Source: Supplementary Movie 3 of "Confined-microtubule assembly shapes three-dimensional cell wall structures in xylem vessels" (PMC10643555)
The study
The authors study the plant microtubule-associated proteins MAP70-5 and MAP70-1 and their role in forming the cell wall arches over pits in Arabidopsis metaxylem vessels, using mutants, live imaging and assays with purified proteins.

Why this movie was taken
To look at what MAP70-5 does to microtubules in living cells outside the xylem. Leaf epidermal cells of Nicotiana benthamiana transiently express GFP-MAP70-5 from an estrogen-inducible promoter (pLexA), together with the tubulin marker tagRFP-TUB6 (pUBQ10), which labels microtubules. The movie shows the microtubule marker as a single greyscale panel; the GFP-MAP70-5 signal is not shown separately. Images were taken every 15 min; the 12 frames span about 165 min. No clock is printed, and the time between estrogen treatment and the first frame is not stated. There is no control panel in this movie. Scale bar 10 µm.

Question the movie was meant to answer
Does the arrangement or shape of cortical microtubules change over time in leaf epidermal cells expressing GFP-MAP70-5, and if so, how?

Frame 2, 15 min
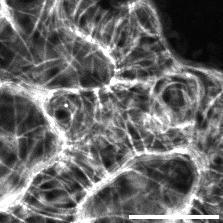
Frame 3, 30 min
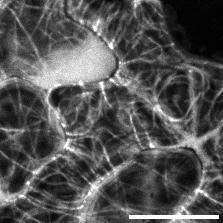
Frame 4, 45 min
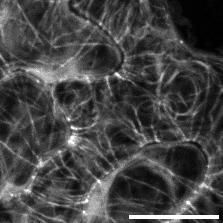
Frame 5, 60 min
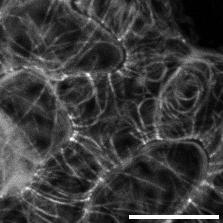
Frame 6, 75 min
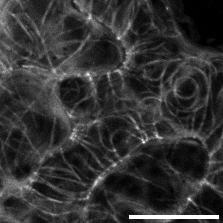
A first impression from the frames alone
Separate loops settle at similar sizes of about 2-3 µm, suggesting a preferred curvature. Seen: the first whorl starts about 4-5 µm wide. Its surviving inner track stays near 2.4 µm from 75 min, while its rim thickens and its wide turns thin out. Loops formed separately near the upper and lower walls are also about 2-3 µm wide. Established: cortical microtubules are stiff and are not expected to hold such tight, repeated curves without extra forces or cross-links. Inference: lattice softening alone would allow a broad range of radii, so a shared size hints at an intrinsic curvature, perhaps set by MAP70-5 cross-linking, by a balance of bundling and bending energy, or by similar-sized objects underneath. A preferred radius could matter for the arched wall edge over xylem pits. Only a few loops in one cell support this.

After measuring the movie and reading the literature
Microtubule rings do not share one size
In one leaf cell making the protein MAP70-5, two of three followed microtubule rings stay near 2.3-2.4 µm wide while the third is larger and unsteady, and rings in the same paper's other cells and purified-protein movies range from about 1.3 to 10 µm, so the match does not show a preferred curvature.

Leaf cells given the xylem protein MAP70-5 curl their cortical microtubules into whorls and rings. The first reader saw separate loops at 2-3 µm and suggested a preferred curvature. The tests that idea needs, a radius distribution over many cells, with controls and protein level, cannot be run here. The tests that could be run went against a universal size.

What is seen. Two of the three named loops, in one cell, hold a similar size. The large whorl has a turn of about 4.9 µm in frames 3-4. From frame 5 an inner track is visible within the wider turns, and it stays at 2.27-2.45 µm through frame 12 while its contrast doubles and its rim broadens modestly and unevenly. A ring near the upper wall is 2.27-2.38 µm in frames 9-12. The lower loop does not settle: about 2 µm, then about 3-3.6 µm, partly merging with a wall-attached arch. A circle search checked on synthetic rings finds arcs from 1.75 to 6.5 µm with no single clean peak.

Does the size repeat? Not in general. With purified MAP70-5 on kinesin-coated glass, the Movie 9 ring is about 4.1 µm and the Movie 8 ring about 7.4 µm, both steady; Movie 6 has loops of about 1.3-2.7 µm by eye. In the paper's figures, 8 of 8 rings that I sized by eye in other cells exceed 5 µm, though two of these carry truncated proteins. Filament width argues against a twofold error in this movie's scale bar.

Explanation. Four of five followed rings are steady, at three different sizes. A ring may therefore keep the size at which it closes, with later microtubules following the first track. In Movie 9 the tails of a loop wind in while its hole stays nearly constant, but that loop was already formed in the first frame, and in the leaf cell templating is only inferred. Local space could also set the size. An underlying organelle is not supported: the whorl's centre swings between dark and background brightness at constant diameter.

The source paper. It shows this movie as Fig. 4b, gives in vitro rings as about 2 µm and similar to leaf rings, and says a stabilised curvature cannot be excluded, an idea from Reviewer 2. The core idea is thus in print. New here is only the size tracking and the wide spread across the paper's own material. A cell-specific preferred size remains possible at about 0.1.

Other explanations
1. Intrinsic curvature stabilised by MAP70-5. For: 2 matching rings here, tight 1.3-2.7 µm loops in Movie 6, and the authors' in vitro value of about 2 µm, 'similar' to leaf rings. Against: steady 4.1 and 7.4 µm rings with the same protein and 8 of 8 rings above 5 µm in other cells. A bias that depends on bundle thickness or dose is not excluded. About 0.12 as the main cause. Needed test, not possible here: radius distribution over many cells against GFP level and controls.
2. Available space (lobe width, neighbours). For: rings look larger where lobes look larger (by eye, not measured). Against: the whorl's inner track forms well away from walls. About 0.2.
3. An organelle or other object beneath. For: whorl centre dark in frames 6 and 10-11 (interior/background 0.36, 0.26, 0.21). Against: centre at background in frames 7-8 (1.00, 1.03) and 0.78 in frame 12 with ring size constant; rings also form on glass. About 0.04; no organelle channel.
4. Selection of small closed circles by eye. For: turns and arcs of 4-6 µm are present in the same cell. Contributes whatever the mechanism.

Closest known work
PMC10643555 (source paper; the only paper opened, large parts read). Same: this movie's rings, the about 2 µm likeness between glass and leaf, and the stabilised-curvature idea. Different, and left as new: diameters followed over time for single rings, and the finding that rings in its own movies and figures span about 1.3-10 µm. PMC8827652 (not opened; search listing only): MAP70-5 in microtubule organisation during lateral root formation, no ring size in the listed abstract opening. MAP6 as a microtubule-curving protein is known here only through the source's discussion. Seven searches gave no other title or opening about MAP70 ring size.

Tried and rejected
A first automated ring search failed its positive control (missed the obvious whorl) and was discarded; a second returned no output; a reduced version passed on synthetic rings but reads small by 0.25-0.5 µm. A twofold scale-bar error was considered and judged unlikely from filament width. An underlying object was tested through interior brightness and not supported. Ring sizes in figures and in Movie 6 are by eye, with perhaps 15-20% error. Not done: ring counts in control Movies 5 and 7, lobe-width measurement, local curvature distribution.

